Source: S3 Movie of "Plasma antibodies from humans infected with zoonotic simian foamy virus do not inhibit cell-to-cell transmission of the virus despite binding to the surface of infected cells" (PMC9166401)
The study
The authors ask how zoonotic simian foamy virus passes from cell to cell in culture, and whether plasma antibodies from infected people affect this. Part of the work uses live imaging of cultures infected with a foamy virus that carries GFP.

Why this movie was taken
It is the uninfected (mock) control for the matching film of BHK-21 cells mixed with GFP-virus-infected cells. BHK-21 hamster kidney cells were seeded at 3000 cells per well in a 96-well plate and kept in an IncuCyte live-cell imager. Phase contrast (grey) shows the cells; green fluorescence was also recorded and would report the GFP virus, which was not added here. Single panel, x4 objective, one image per hour over 4 days, played at 4 frames per second. The printed clock runs from 0d 0h to 4d 0h. Scale bar 1.00 mm; field 4.34 x 3.25 mm.

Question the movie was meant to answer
Without virus, how do the number, arrangement, shape and movement of BHK-21 cells change, if at all, over four days?

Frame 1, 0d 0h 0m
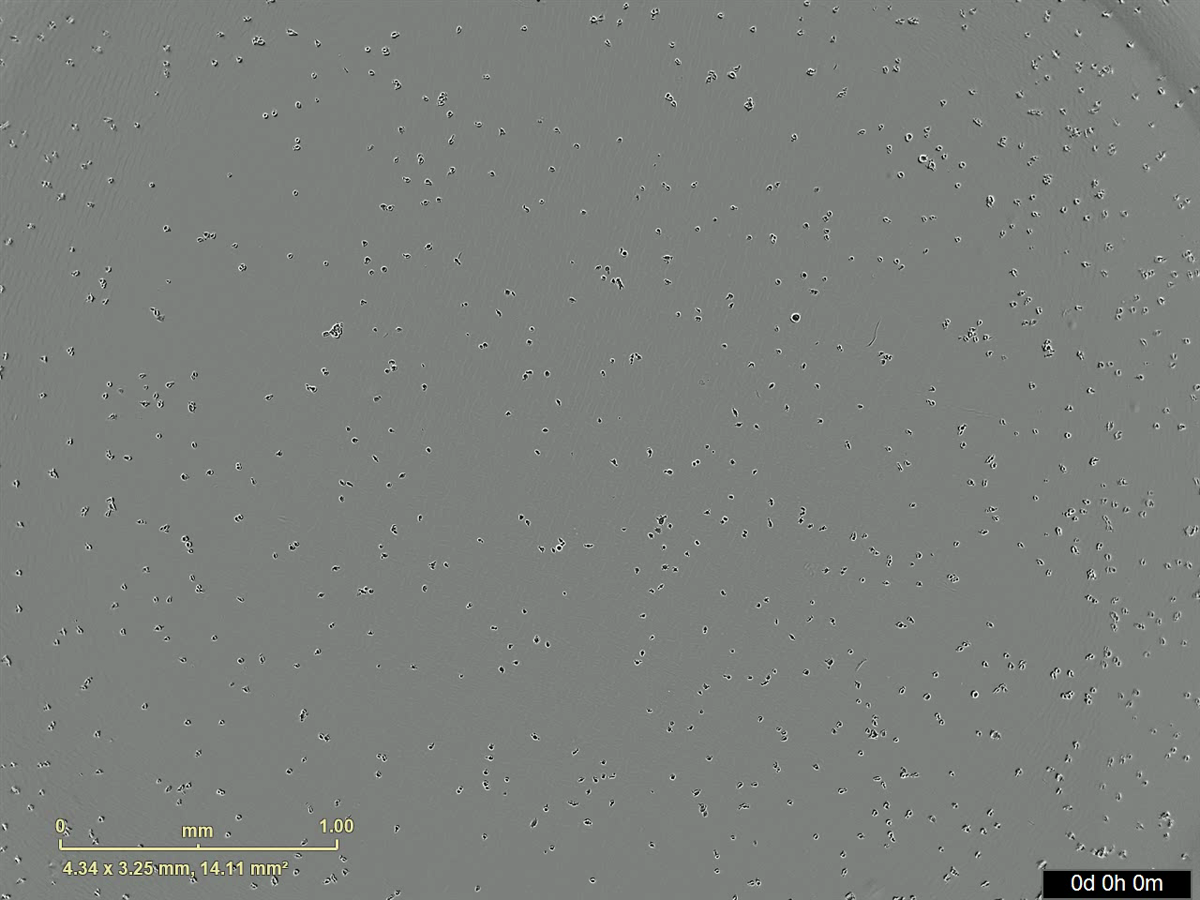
These are BHK-21 cells, a fibroblast-like line from baby hamster kidney that grows attached to plastic. After being detached for seeding, such cells normally settle as spheres, grip the substrate through integrins, and spread by actin-driven protrusion into motile spindles. They then round up for each mitosis, with one measured doubling time of about 15.5 hours for adherent BHK-21 (PMC8153295), and as they crowd they tend to align in swirling parallel streams.

The matching film adds GFP-virus-infected cells. Foamy viruses typically turn infected monolayers into multinucleate, vacuolated giant cells (PMC8003144), and BHK cells are among those they damage (PMC6410131). This mock well shows what the cells do on their own, so that crowding, rounding or clumping is not mistaken for a viral effect.

At time zero the culture is freshly seeded and sparse. Nearly all cells are small, compact and refractile, without the long processes of spread fibroblasts, so they have probably only just settled. Most are single or in pairs and small clumps, probably incompletely dispersed cells rather than growing colonies. One sphere near the middle of the well is far larger than its neighbours, about 40 µm across against a typical 25 µm, so size already varies without virus. Cells lie denser toward one side, probably from uneven settling. Wide bare substrate leaves ample room to grow, and no GFP signal is evident.

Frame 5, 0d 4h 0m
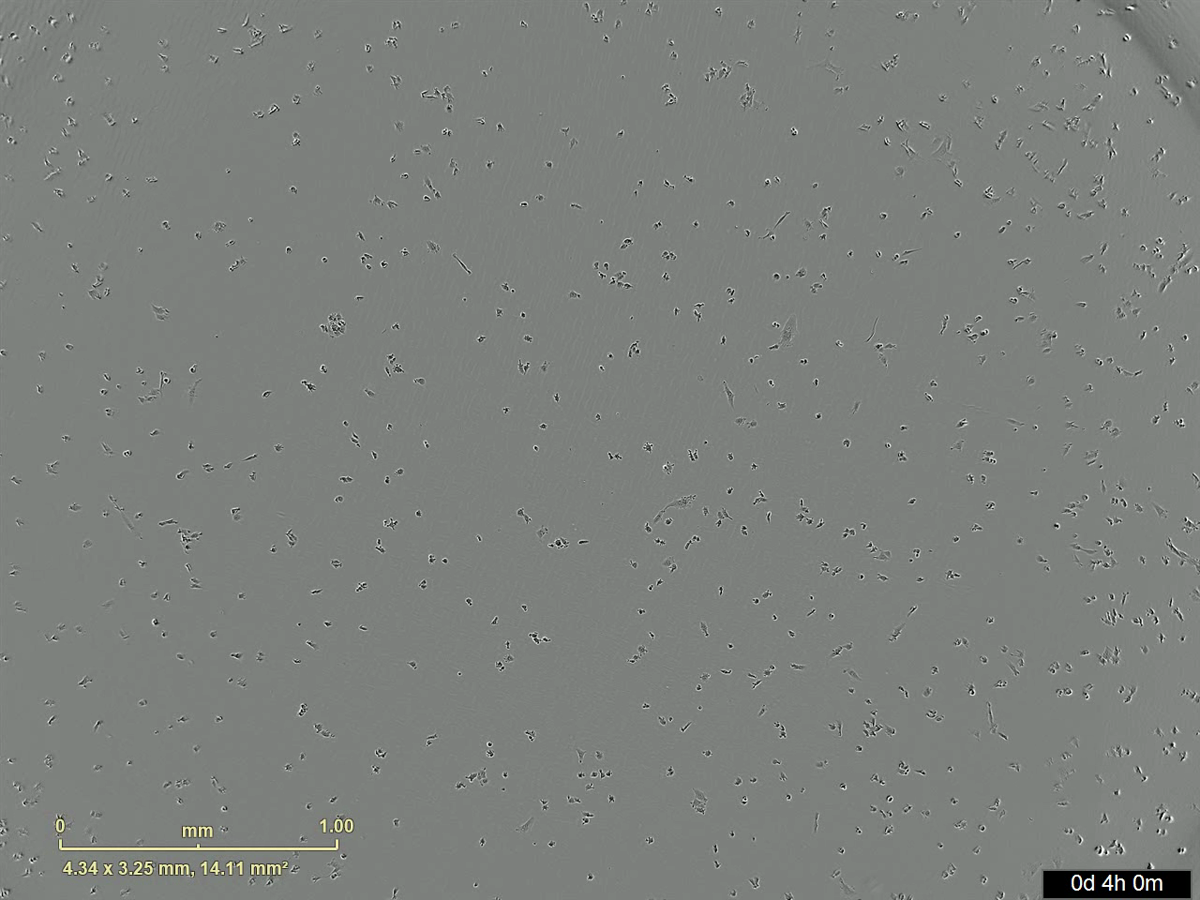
The BHK-21 cells are passing from settling to spreading, though far from in step. During the first hour most stay compact. Over the next three, a growing number turn angular, then flatten into thin, low-contrast spindles or put out processes, the longest ordinary ones about 100 µm from end to end. Many others are still small and refractile at 4 h. Most cells and clumps can be followed near their starting places, which suggests they are now held to the plastic rather than drifting.

The outsized sphere is among the first to spread. Within an hour it grips and fringes itself with processes, and by 4 h it is one thin, granular cell more than 120 µm long. Having started as a single body apart from its neighbours, it did not form here by fusion. It is probably a polyploid or multinucleate cell carried over from the stock culture.

In fibroblasts generally, integrin contacts trigger Rac-driven actin protrusion, and contractility then polarises the cell. That probably underlies these shapes, with the laggards slower to recover from detachment.

Cell number shows no clear rise, as expected well inside one cell cycle, so the extra area covered comes from spreading, not division. There is still no GFP signal, so elongation, contact and one very large flat cell all occur without virus.

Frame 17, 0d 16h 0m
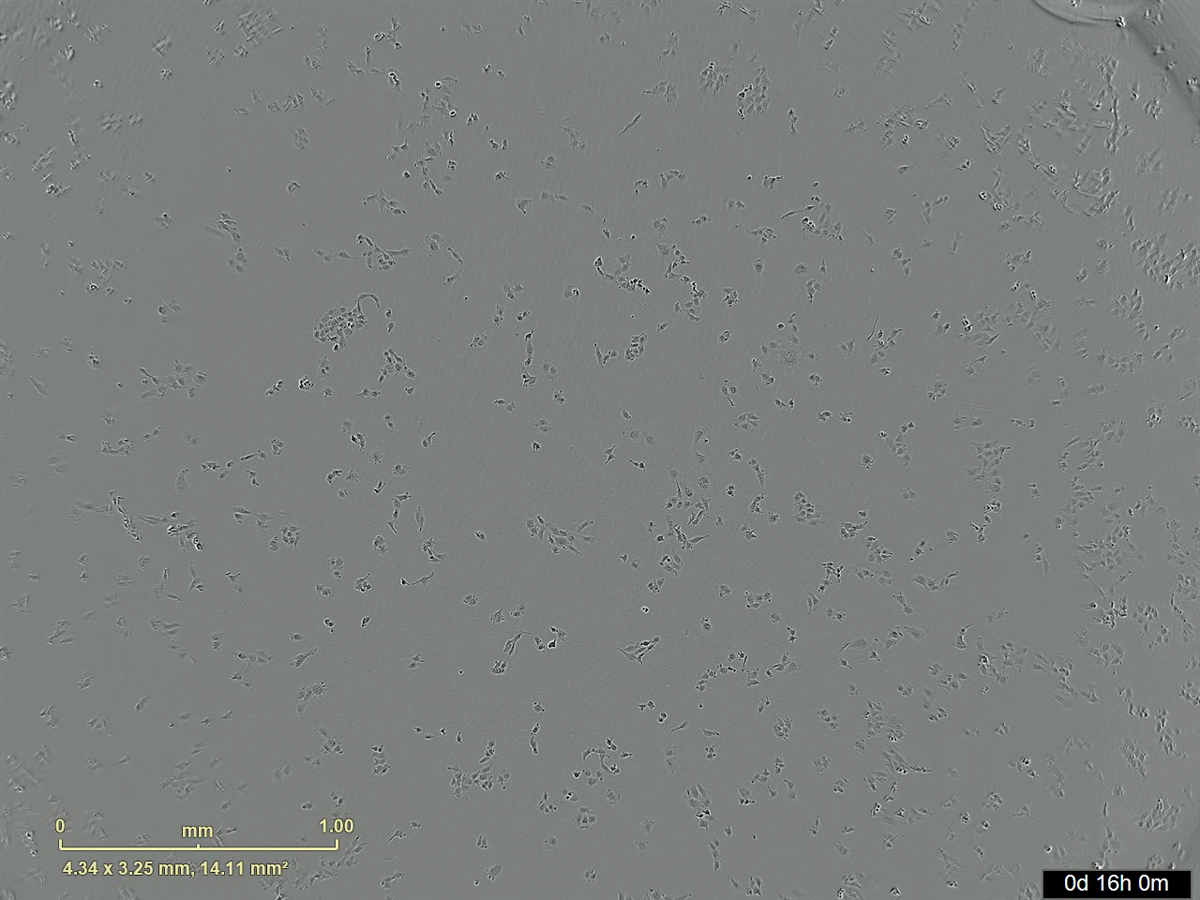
The BHK-21 cells have largely finished spreading and are now beginning to multiply. Over the first half of this interval the laggards flatten into angular or short spindle-shaped cells. From about 10 to 12 h, places that held a single cell or pair increasingly hold loose groups of several cells, and by 16 h the culture looks about half as numerous again as at 4 h.

Division is probably the main source, since groups enlarge near their starting places and the timing fits a first cell cycle after seeding. Local crawling also rearranges cells into short chains and arcs, so some groups may have gained members by migration. Scattered bright, compact cells are probably rounded for mitosis, though hourly images at this scale cannot exclude dying or poorly attached ones.

The largest clump has opened into a patch in which separate cell bodies can be made out, which argues against fusion. The giant flat cell stays a single thin body roughly 100 µm across, with a granular centre and a fringed margin, while small neighbours multiply beside it. That fits a large cell that cycles slowly, if at all. With no GFP signal, clustering here is ordinary growth, and much of the substrate is still bare.

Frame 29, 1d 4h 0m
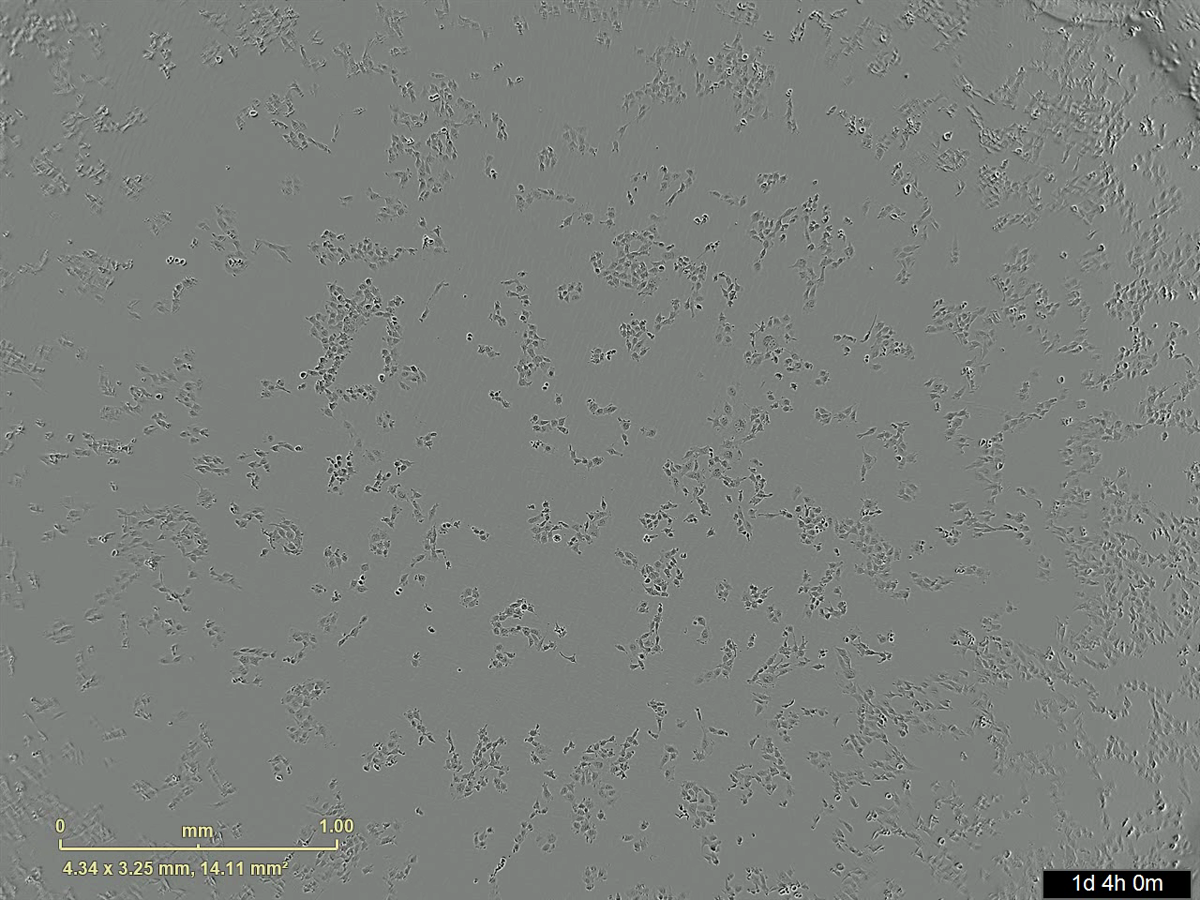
The BHK-21 cells are now in sustained proliferation, and their small groups are growing into colonies. Visible cell bodies roughly double over these 12 hours, close to the doubling time expected of the line, and sites that held a few cells come to hold patches of perhaps ten to several dozen. Bright, compact cells, often paired, appear at changing places among flat neighbours and rarely persist from one time to the next. That supports the earlier reading of mitotic rounding, although individual divisions cannot be followed.

The cells also keep crawling. The largest patch and a neighbouring group extend toward each other and by about 24 h enclose a ring of bare substrate. The gap was probably never occupied, so cell loss is not needed to explain it. Toward the well edge, where cells were already denser, patches merge first and elongated cells begin to lie parallel, probably through contact guidance between neighbours.

The giant cell crawls among the colonies, its coarsely spotted centre now distinct, and by about 24 h a second giant lies some 400 µm away with a fan-shaped lamella around a similar centre. Several nuclei, or one lobed nucleus, could give the spots; phase contrast does not decide. Ordinary colonies still consist of many small, separate bodies with no GFP signal, so merging patches here do not imply cell fusion.

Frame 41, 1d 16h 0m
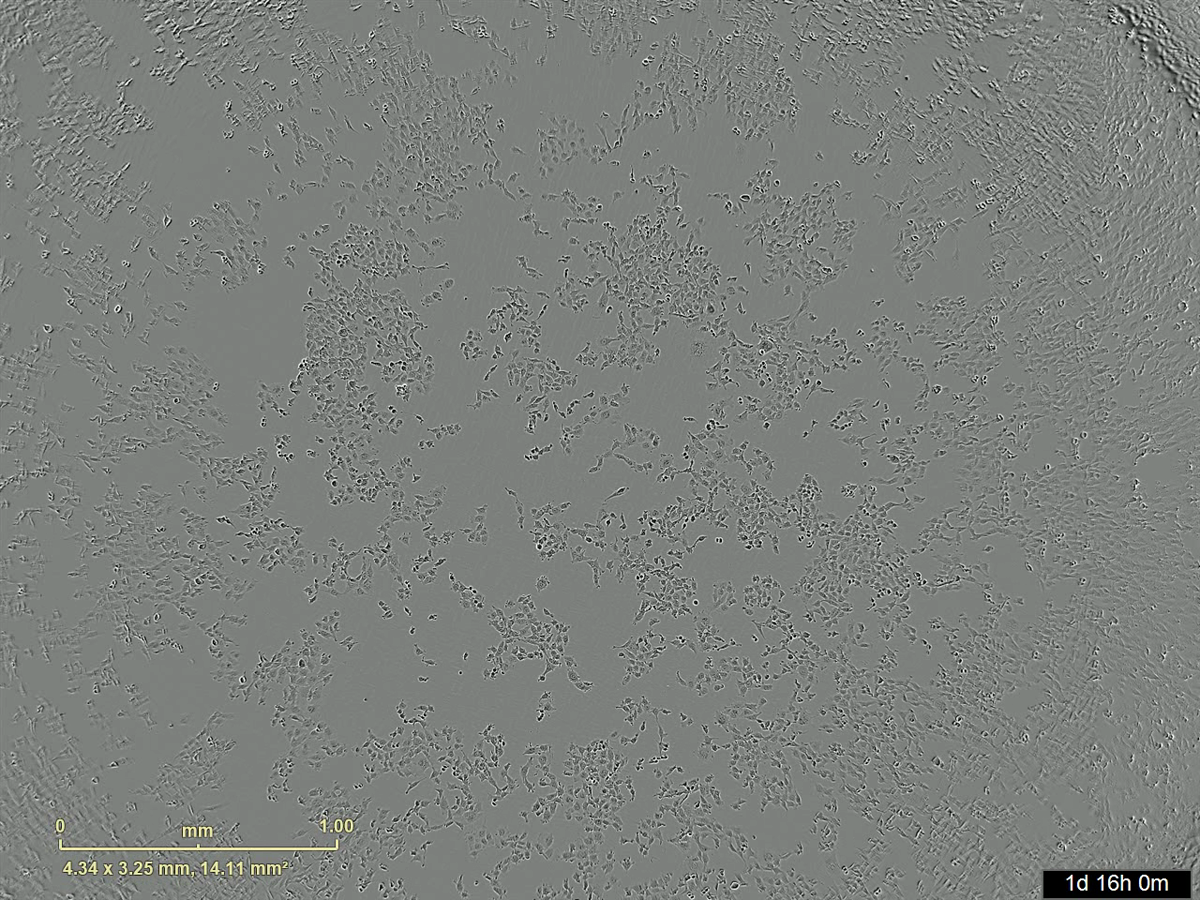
The BHK-21 cells keep multiplying fast enough that colonies now merge into a network, with visible bodies doubling again in these 12 hours. Occupied area rises steadily, and colonies grow both by filling in and by pushing outward. The ring of bare substrate noted earlier is largely filled by about 1d 10h, probably by division plus crawling into free space, which supports the view that it was unoccupied rather than a site of cell loss.

Near the well edge, patches join into an almost continuous sheet by about 1d 14h, and spindles lie in parallel streams running in different directions. Crowded fibroblasts elsewhere align by steric contact and mutual guidance, probably the cause here, although meniscus shading accentuates the texture. Central cells, with gaps still around them, remain less ordered.

Small rounded cells still come and go, as expected for mitosis. The first giant cell also rounds up at 1d 9h, stays compact for about six hours, then begins to flatten as one granular body, with no comparable daughter beside it. That is probably a long mitosis ending without cleavage; in Ras-activated fibroblasts, such slippage makes large multinucleate cells that survive for days (PMC4562906). The second giant rounds and respreads near 1d 8h, then advances a broad lamella into bare substrate. GFP remains absent, so giant cells need no virus here.

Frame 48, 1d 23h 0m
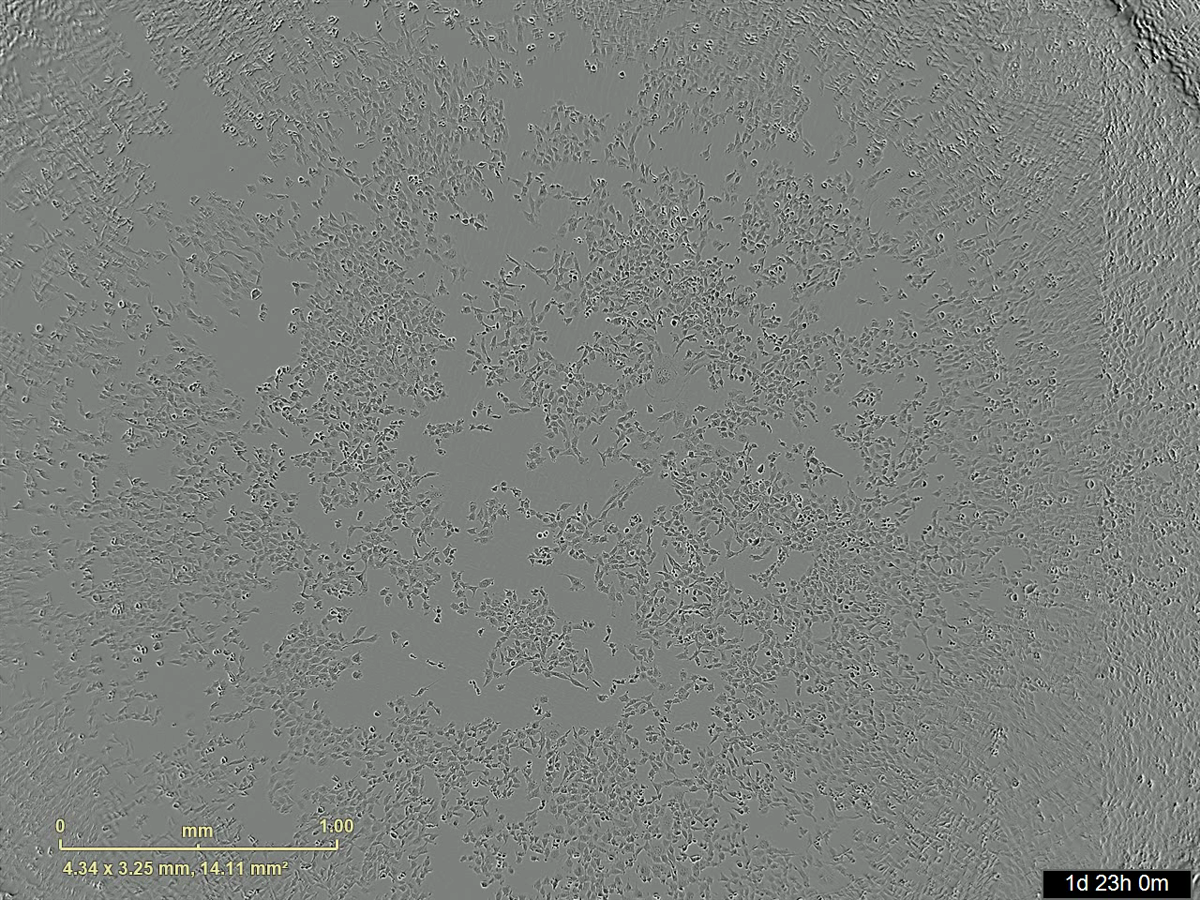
The BHK-21 cells are closing the spaces between colonies, so the network is becoming a nearly continuous sheet with bare islands mainly near its centre. Small gaps toward the denser edge are largely covered by about 1d 20h, while the wider central ones shrink more slowly and still have ragged borders. Seven hours is probably only about half a cell cycle, so asynchronous divisions add cells while neighbours crawl into the free space. Elongated and isolated cells in and beside the gaps fit that migration, and scattered small rounded cells or pairs that come and go fit continued mitosis. Contact has not visibly halted growth.

The second giant cell crosses one central gap at about 20 µm per hour behind a smooth lamella some 180 µm wide, trailing its granular centre. Such a polarised fan and steady travel mean it is alive and motile. The first giant has flattened again and also crawls, so its long rounding was not death.

The coarse relief and cross-hatching near the edge change abruptly between hours, with a straight boundary that no cell layer would make, so they are largely optical. The earlier reading of parallel streams there is therefore less secure.

Ordinary crowded cells remain small and separate, with no evident GFP. A syncytium-like outline is therefore possible without infection, but in very few cells.

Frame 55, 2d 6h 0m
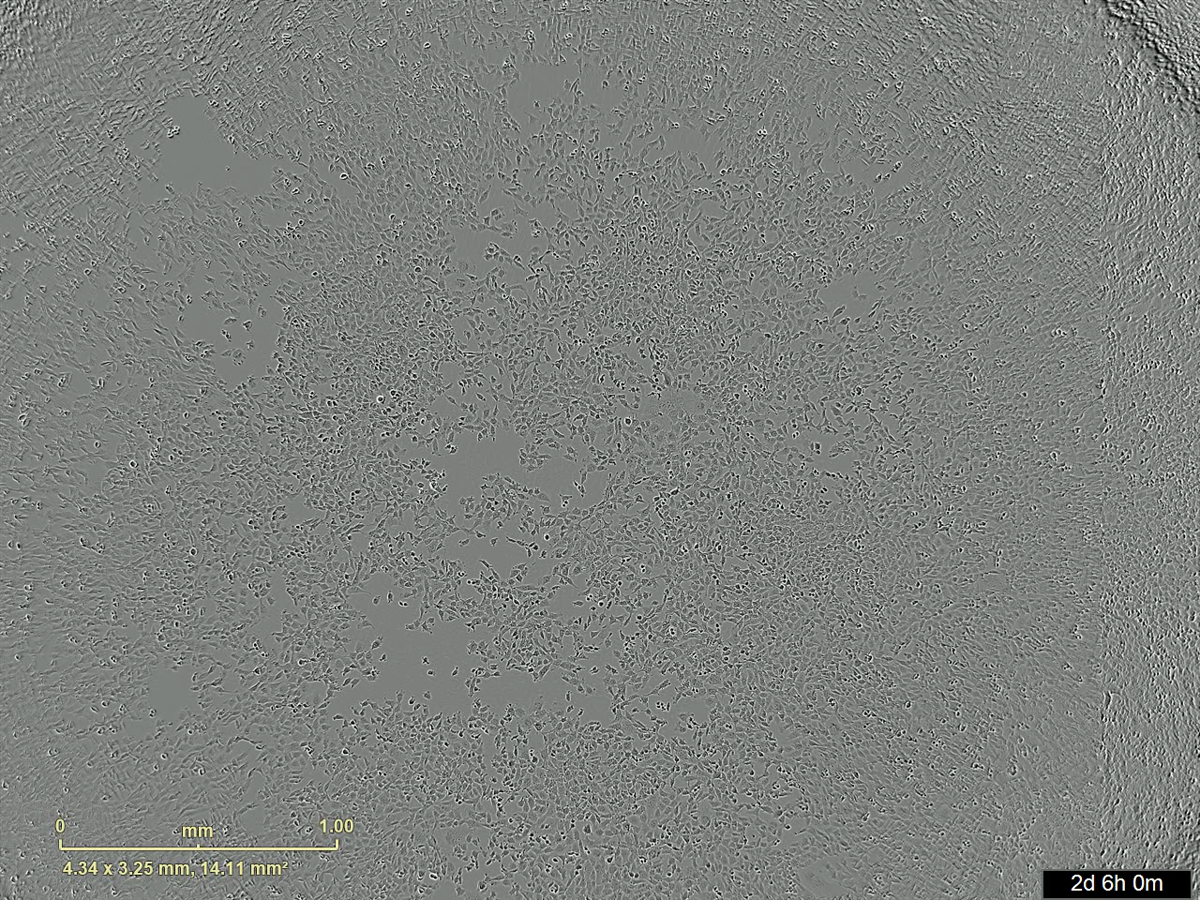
The BHK-21 cells are now close to confluence, since continued division and crawling have reduced the bare substrate to separate islands. Covering is gradual: many narrow gaps between colonies are gone by about 2d 2h, while the widest, near the centre and in a few places toward the sparser side, only shrink. A gap's closing time probably depends mostly on its starting width.

Gap borders stay ragged, with spindles and single cells ahead of the edge. That suggests cells enter individually, as fibroblasts commonly do, rather than as a cohesive epithelial sheet. One central space is filled differently: the second giant cell settles in it as an extremely thin sheet nearly 200 µm across, so faint that only its speckled centre separates it from bare plastic. Another large flat cell, about 100 µm across, becomes visible toward the denser edge by about 2d 3h.

Where neighbours touch on all sides, more cells form a low-contrast mosaic of small polygonal bodies, probably because crowding leaves no free edge to elongate into. Small rounded cells and pairs remain scattered even in dense areas, so division probably continues, though slowing cannot be judged without counts.

The mosaic keeps its fine cell-sized grain and no GFP is evident, so this smoother look reflects packing rather than widespread fusion.

